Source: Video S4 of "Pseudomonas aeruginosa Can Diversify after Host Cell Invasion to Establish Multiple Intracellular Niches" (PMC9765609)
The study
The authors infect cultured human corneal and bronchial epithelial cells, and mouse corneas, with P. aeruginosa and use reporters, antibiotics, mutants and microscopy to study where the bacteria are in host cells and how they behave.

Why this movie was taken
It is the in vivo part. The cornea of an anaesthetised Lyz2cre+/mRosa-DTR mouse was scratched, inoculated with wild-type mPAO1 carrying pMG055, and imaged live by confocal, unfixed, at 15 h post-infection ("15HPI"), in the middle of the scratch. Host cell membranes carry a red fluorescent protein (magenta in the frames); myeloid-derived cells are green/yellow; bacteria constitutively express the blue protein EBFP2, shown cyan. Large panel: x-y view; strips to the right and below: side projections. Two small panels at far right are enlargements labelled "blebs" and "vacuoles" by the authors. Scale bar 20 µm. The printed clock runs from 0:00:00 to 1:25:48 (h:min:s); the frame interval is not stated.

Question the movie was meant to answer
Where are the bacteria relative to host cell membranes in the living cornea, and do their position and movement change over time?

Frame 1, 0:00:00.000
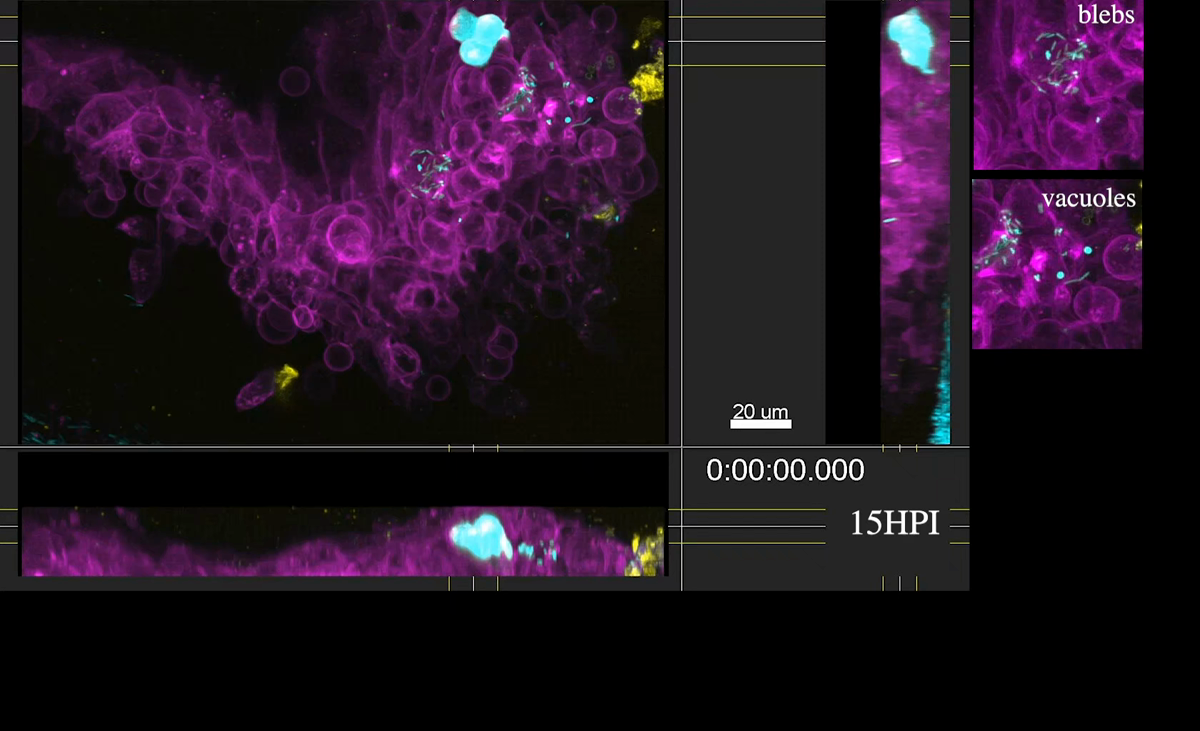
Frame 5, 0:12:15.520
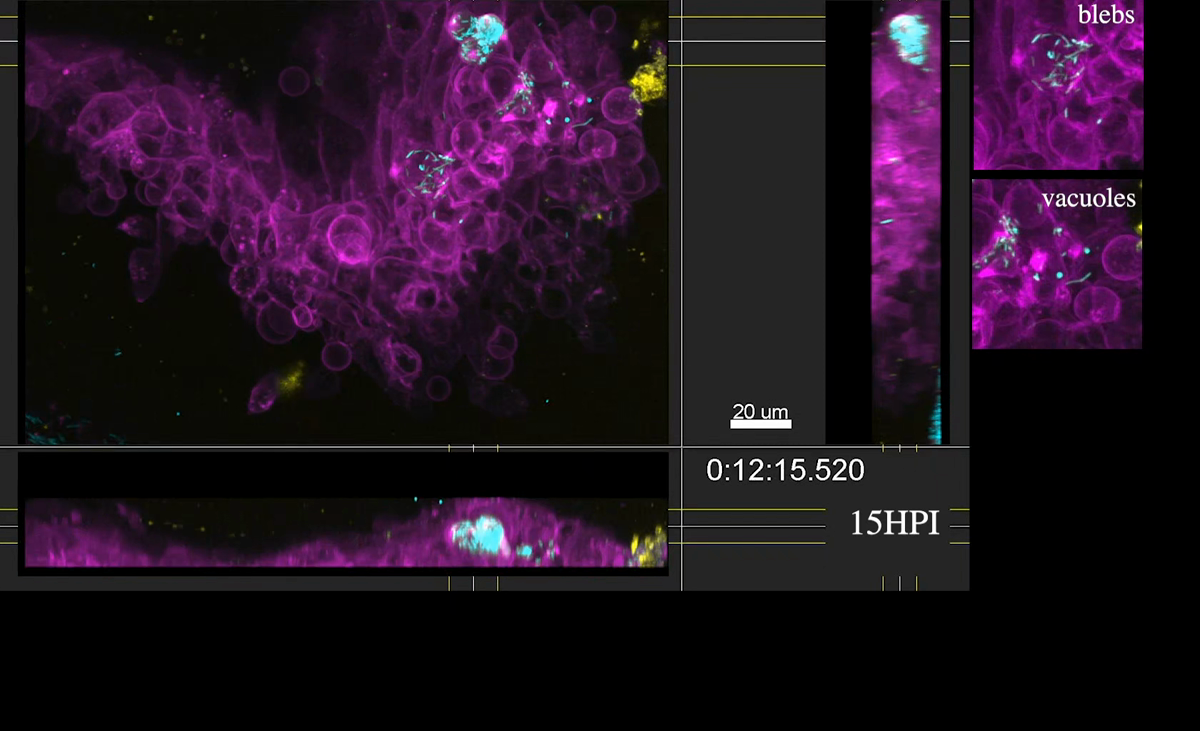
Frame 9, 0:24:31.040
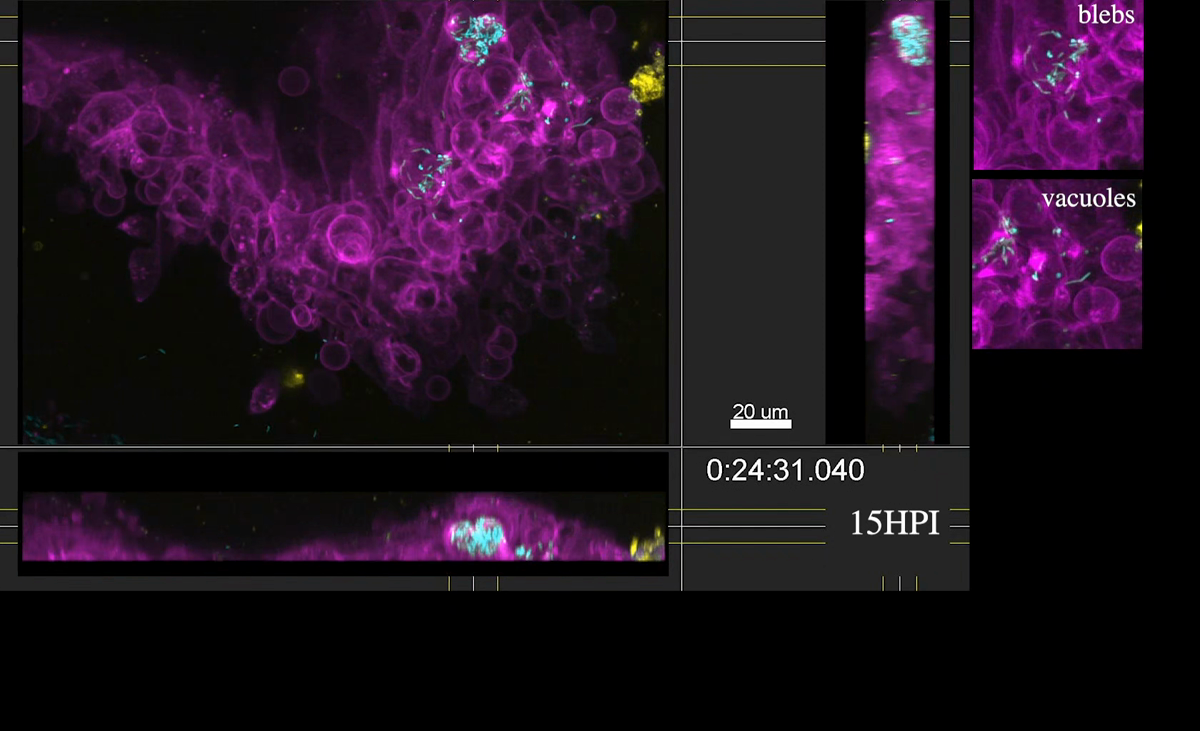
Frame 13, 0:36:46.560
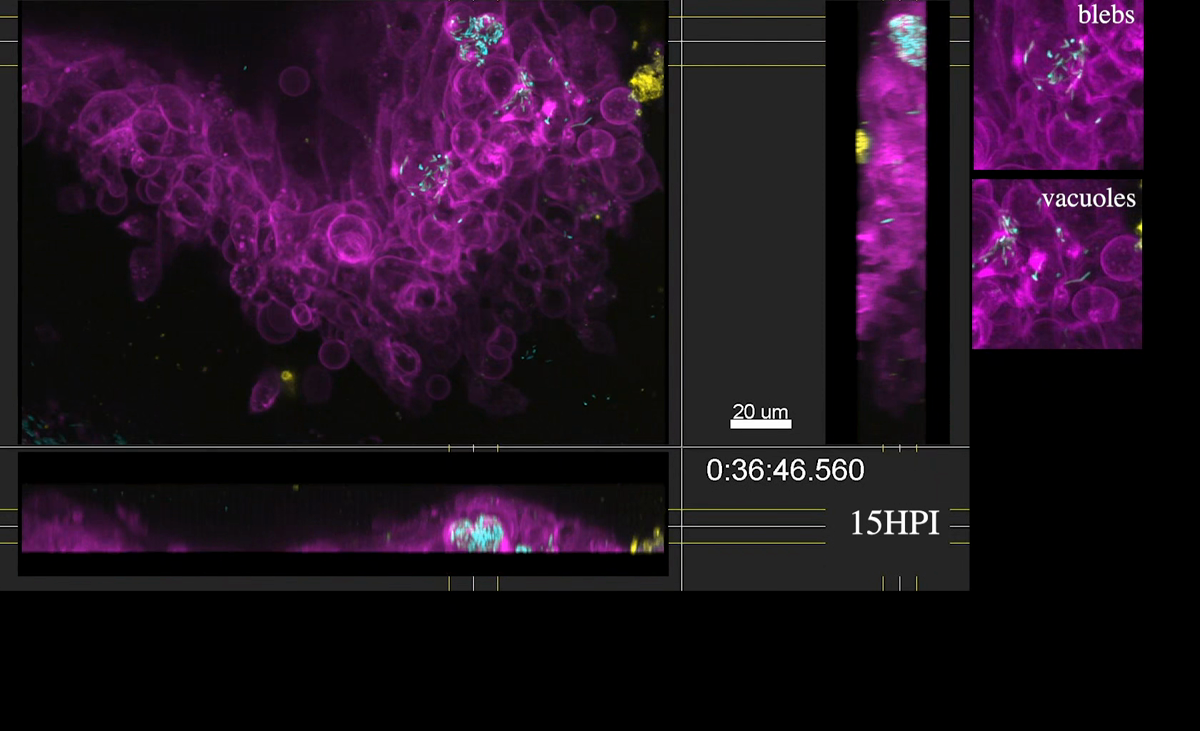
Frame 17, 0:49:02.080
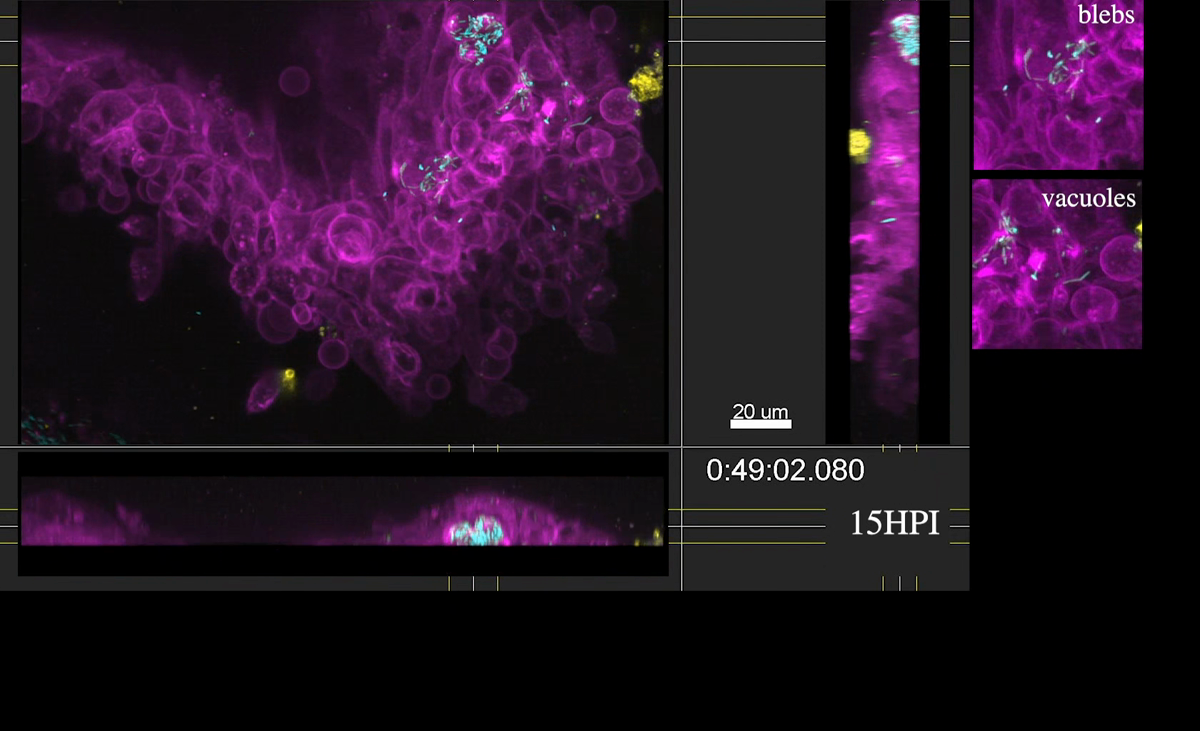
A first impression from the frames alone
The smooth rim arcs may be multi-plane traces of a few swimmers rather than chains of many rods. Frames: at 12, 18, 49 and 55 min the rim carries arcs longer than one rod, dimmer and greyer than the sharp inner rods. At other times the same circle shows separate rods, and inner rods keep their places. Inference: if the enlargement sums several optical planes taken in sequence, one bacterium circling along the membrane would be caught repeatedly and drawn as a segmented arc, while still bacteria would stay sharp. The arc would then hold movement information inside one time point, at a much finer time scale than the 6 min interval. Alternatives are a bent filament or several rods end to end.

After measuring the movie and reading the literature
Bacterial arcs along a bleb edge: cause undecided
Curved streaks of bacteria along the edge of one swollen host-cell bubble in a living mouse cornea are real, but a flattened, compressed movie cannot tell several rods lying in a row from one moving bacterium recorded more than once, and several rods is the simpler reading.

The test that would settle this cannot be run: the individual planes and their times are not published. Everything below concerns one bleb in one recording.

What is seen. The bleb is a near-circle about 16 µm across in a living mouse cornea. Along its edge, unbroken bacterial arcs exceed a single 2.6 µm rod at 3 of the 4 named times (5.9, 6.9 and 4.9 µm at 12, 18 and 49 min; 3.3 µm at 55), and at several unnamed ones. Only 2 of 4 are dim; the 12 and 18 min arcs are bright, and greyness is cyan over magenta membrane. In the first 25 min the edge bacteria are unrelated from one time point to the next, while inner bacteria largely keep their places. Later the edge is quieter, but the tissue is also leaving the imaged depth by about 16 µm.

What is untested is the cause. I favour several rods in a row, merged by projection and compression. At 0 min, the one time point with a sharper published copy, the longest arc separates into about four or more rods. Random rods at the observed crowding give runs as long as those at the four named times in 11-54% of trials. The left half of the 49 min arc was already there at 43 min.

Evidence against me: pooled over the first eight time points, runs are longer than chance for 2.6 µm rods (p = 0.014), although not if rods are taken as 3.1 µm or longer. The 12 and 18 min arcs, and the lower half of the 49 min arc, do not persist; moving cells would do this too. An apparent match of the lower half to 55 min failed against a baseline. Repeated images of one cell could also look like the staggered rods in Fig. 9.

The fast-swimmer version has a speed problem. On assumed plane spacing of 8-15 s, an ordered arc allows under 0.4 µm/s, while a fast swimmer would scatter copies around the edge (p = 0.024 for three in one 7 µm arc). A slow creeping cell, distortion during scanning, or one long body remain possible; a kinked 6.5 µm body stays in the neighbouring crop at 15 of 15 time points.

The source paper already reports swimming inside these blebs, and related work shows it in cultured cells and for E. coli in vesicles. What remains new is only the idea of reading tracks from one stack. My limited searches found no such reading in this setting. Raw planes with times would decide.

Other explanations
A. ONE FAST SWIMMER caught in successive planes, drawn as an ordered arc: about 10%. For: early edge positions are unrelated between time points; 12 and 18 min arcs are transient; the authors state that bacteria swim in blebs. Against: a gap-free ordered arc needs less than one rod (2.6 µm) of advance per plane. If stacks ran back to back (suggested by the non-round 6 min 7.76 s interval) over about 23 µm depth with a 0.5-1 µm step (assumed), plane spacing is about 8-15 s, so <0.4 µm/s. At tens of µm/s (established knowledge) a cell would lap the 49 µm edge between planes; random copies all landing in one 7 µm arc have p = 0.024 (3 copies) or 0.003 (4). All of this rests on unpublished timing; a fast resonant scan with idle time between stacks would weaken it.

B. SLOW CREEPING CELL across planes: about 8%. Cytoplasmic twitching is about 0.05-0.07 µm/s (PMC6703432), giving 0.4-1 µm per plane on the same assumptions. Not excluded for transient arcs.

C. STRETCHING WITHIN ONE PLANE by line scanning of a moving cell: about 7%. Scan direction and speed unknown; explains left-side arcs better than top ones.

D. ONE LONG OR UNDIVIDED CELL, or a fixed end-to-end chain: about 15%. For: the neighbouring S6 crop holds one kinked 6.2-6.7 µm body at 15 of 15 time points. Against at the edge: arcs of differing length come and go, and the 0 min arc resolves into rods.

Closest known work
Nearest: PMC9765609 (opened, the source): same bleb; already reports bacteria swimming inside it. What is left as new is only the untested idea that one stack holds several positions of one bacterium.
PMC6703432 (opened, passages): same laboratory, cultured cells; says P. aeruginosa swims in bleb niches by real-time observation and measures cytoplasmic twitching; no stacks read as tracks.
PMC8853526 (opened, passages): restates flagellar swimming in blebs.
PMC9407364 (opened, passages): enclosed E. coli 'typically swam just below the inner surface' of synthetic vesicles; same edge preference, other organism and container.
PMC5155295 (opened, passages): P. aeruginosa on curved swimming paths near host cell surfaces, not enclosed.
PMC3909247 (opened, passages): 3D swimming patterns, not enclosed.
PMC9273218 (not opened, search entry only): swimmers in biofilm from time-lapse confocal frames, not planes of one stack.

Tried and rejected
Plane-by-plane test: impossible; the side views' projection band appears to cover the large cluster and miss the bleb. Plane step from pixel pairing in the side strip: rejected, probably chroma subsampling; luma showed only a weak pairing. Radial thickness of arcs: 4.0-5.0 px at all time points, no discrimination. Sector pixel correlation as proof that arcs persist: withdrawn after baselines were computed. Random-crowding null as proof: weakened, because its pooled result depends on assumed rod length and threshold. My earlier statement that the 49 min arc is wholly static: withdrawn; only its left half matches 43 min. Template match of the S4 inset to S5: poor (0.37), unused. Late quiet as loss of motility: left open because the tissue leaves the imaged depth.

